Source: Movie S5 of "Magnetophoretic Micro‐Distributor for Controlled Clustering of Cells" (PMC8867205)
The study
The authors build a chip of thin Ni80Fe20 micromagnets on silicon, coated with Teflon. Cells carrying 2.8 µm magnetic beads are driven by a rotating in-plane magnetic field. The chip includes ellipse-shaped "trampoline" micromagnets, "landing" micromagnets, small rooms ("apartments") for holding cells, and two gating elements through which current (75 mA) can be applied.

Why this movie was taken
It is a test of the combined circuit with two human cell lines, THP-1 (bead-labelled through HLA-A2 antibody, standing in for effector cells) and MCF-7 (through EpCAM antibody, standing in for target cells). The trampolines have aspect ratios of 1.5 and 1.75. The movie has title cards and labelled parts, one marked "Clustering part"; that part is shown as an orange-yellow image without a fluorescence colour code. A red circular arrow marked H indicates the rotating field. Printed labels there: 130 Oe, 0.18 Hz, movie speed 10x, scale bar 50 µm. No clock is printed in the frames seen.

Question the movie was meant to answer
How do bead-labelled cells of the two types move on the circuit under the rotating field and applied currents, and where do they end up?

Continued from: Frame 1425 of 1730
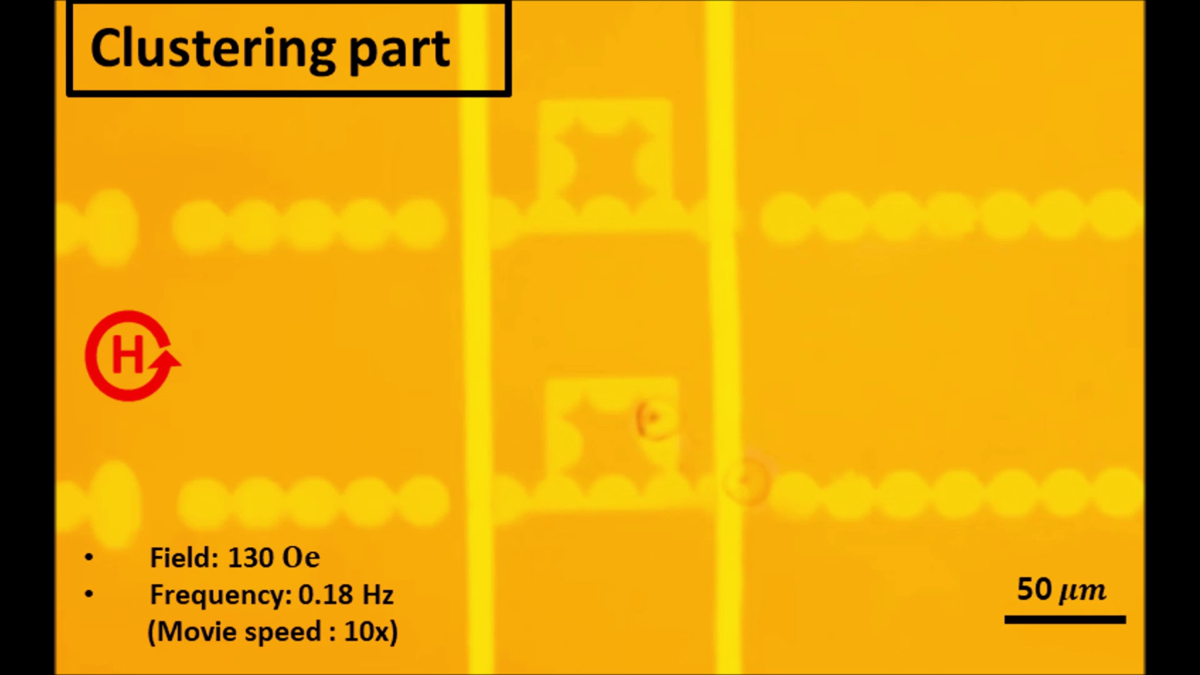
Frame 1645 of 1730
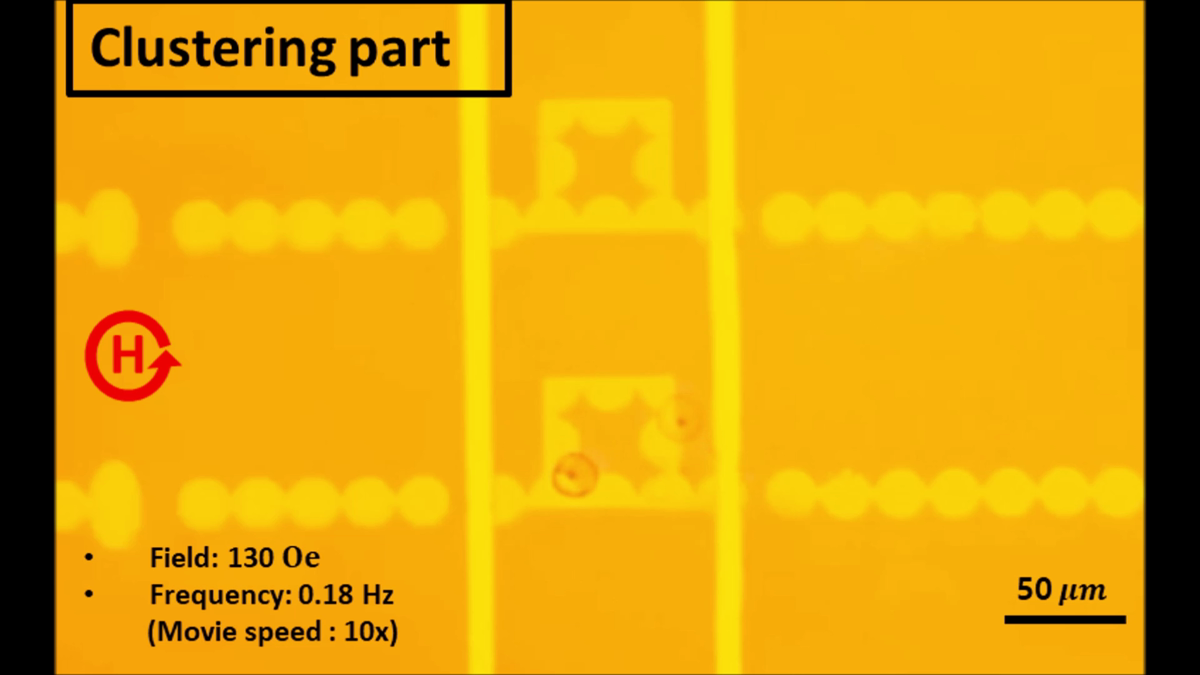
The small THP-1 cell has lapped its room and then stalled, while the MCF-7 cell has cleared the second gate but not gone in. Carried clockwise from the lobe facing the conductor round the base, far wall and top, the THP-1 cell completed one lap in about seven field turns at typical playback rates. At the upper corner near the gate it slipped back about 10 µm before going on, so circulation is net clockwise with a local step back where two lobes' poles probably compete for the bead. It then ran along the base to the opposite lower corner and stayed there for about three turns, shifting only within some 10 µm. Keeping to the inner edge for a full lap is the clearest evidence yet of magnetic retention and argues against adhesion, though the stall shows that the drive is intermittent.

The MCF-7 cell crossed slowly, lingering on the conductor for around ten turns while drifting upward, unlike the first MCF-7 cell's quick jump. It now lies against the outside of the near wall, by the upper corner. Its bead was probably captured by the outer wall's pole, which should travel counterclockwise, opposite to the inner face. Bead position or current timing could explain the detour. The cells are about 50 µm apart, round and not touching, so pairing here remains unproven.

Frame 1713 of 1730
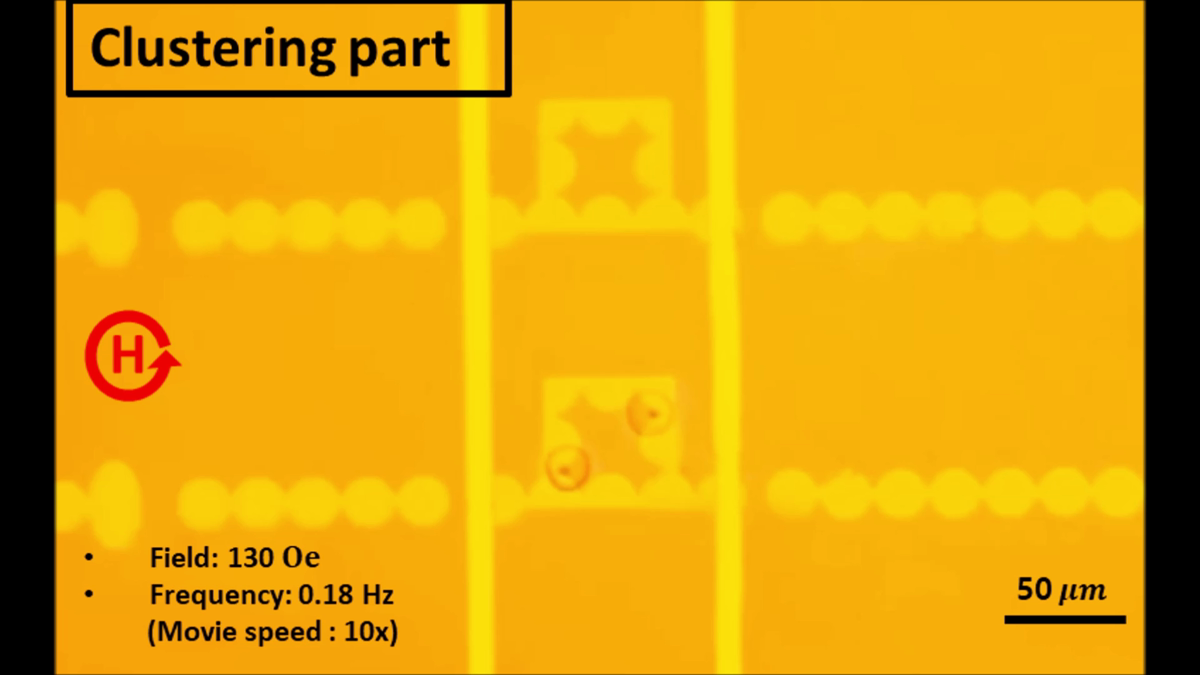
The MCF-7 cell has now slipped across the near wall into the room's upper corner, so both partners share one room at last. Its probable EpCAM-held bead first crept about 5 µm up the outside of the wall over some three field turns. It then jumped about 11 µm inward in roughly one turn or less, if playback is 25 to 30 frames per second, to the corner between two inner lobes. The picture is held from there, so whether the cell settles is not shown. The bead was probably lost by the outer edge's travelling pole and caught by an inner one. The thin wall evidently did not block the cell body, which still overlaps it; the wall is mainly a magnetic barrier, and a leaky one. My last reading, that the outer pole had captured the cell, therefore describes only a temporary stop.

The small THP-1 cell shifts only about 5 µm in the opposite lower corner, so it has not resumed its circuit. The cells are about 40 µm apart, round, without visible blebs or contact, so they are co-confined but not clustered, and how well MCF-7 is retained is untested.

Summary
Human cells ride this circuit as passive cargo. Antibody-bound beads, on HLA-A2 for THP-1 and EpCAM for MCF-7, probably follow magnetic poles around each magnet, dragging and rolling the cell. Times are frame numbers, because clips are edited, pictures are often held, and no clock is shown.

Under the clockwise field, a large THP-1 cell left the first trampoline for the landing discs by frame 257. A small one rounded that trampoline, took the lower branch (frame 397) and crossed after the longer ellipse by frame 449. In separate clips, THP-1 cells paused at the first gate, then entered the upper room (large, by 665) and lower room (small, by 849) after "Current On" appeared.

Under the counterclockwise field, MCF-7 cells came from the opposite side. One was straddling the base of the occupied upper room at frame 1173, its bead at the inner edge. On the lower branch, the small THP-1 cell lapped its room once and then stalled in a corner (by 1645), and MCF-7 crossed the near wall to join it by 1713, about 40 µm away.

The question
The movie answers the question partly. It clearly shows both cell types being towed along the magnets, and one large and one small THP-1 cell taking different branches (frames 257, 397, 449). One pair ends in the same room (1713); the upper pair is last seen as MCF-7 enters (1173).

Size as the cause is plausible but not isolated: there is one cell per class here, and bead load is unknown. The paper's Movie S2 repeats the split with a 16 µm and a 12 µm live THP-1 cell. The current's role is unproven: crossings followed the marker (585–665, 765–849, 1101–1173, 1365–1645), but no current-off attempt is shown. The paper's Movie S4 labels off and on for beads, but one bead passes the conductor between an off and an on label, so it does not settle this. Retention is best supported by the THP-1 lap; the large THP-1 cell's stillness (993–1173) could be adhesion, and retention of MCF-7 is untested. No contact, clustering or killing was seen.

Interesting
First, the two lower-branch cells shared a room without touching (1713). Poles may keep bead-bearing cells at separate lobes, so co-confinement might not bring about the membrane contact that an effector–target assay needs. Confidence is low, since the movie ends soon after. Longer recording, with the field rotating or off, would test it.

Second, MCF-7 hung outward from its bead during a pause (1173), and probable beads shifted within THP-1 outlines (257, 665). The large THP-1 cell in the upper room carried a row of bead-sized knobs (921–1173) and did not circulate. Towing probably concentrates force on a small membrane patch, could cluster or stress HLA-A2 or EpCAM, and may fail when several beads are held at once. The rolling is moderately certain; any effect on the cell is a guess. Receptor imaging, calcium and viability dyes could compare towed with untowed cells, and bead counts could be set against motion.

Third, the rooms are closed outlines of magnetic film with no doorway. Both THP-1 cells entered over the foot of a wall (665, 849), and one MCF-7 cell over the wall itself while its body still overlapped it (1645–1713). The wall therefore probably confines the bead rather than the cell, and a barrier that lets cells in may let them out. Confidence is moderate from a few cells. Counting escapes against measured diameter and bead number would test it.

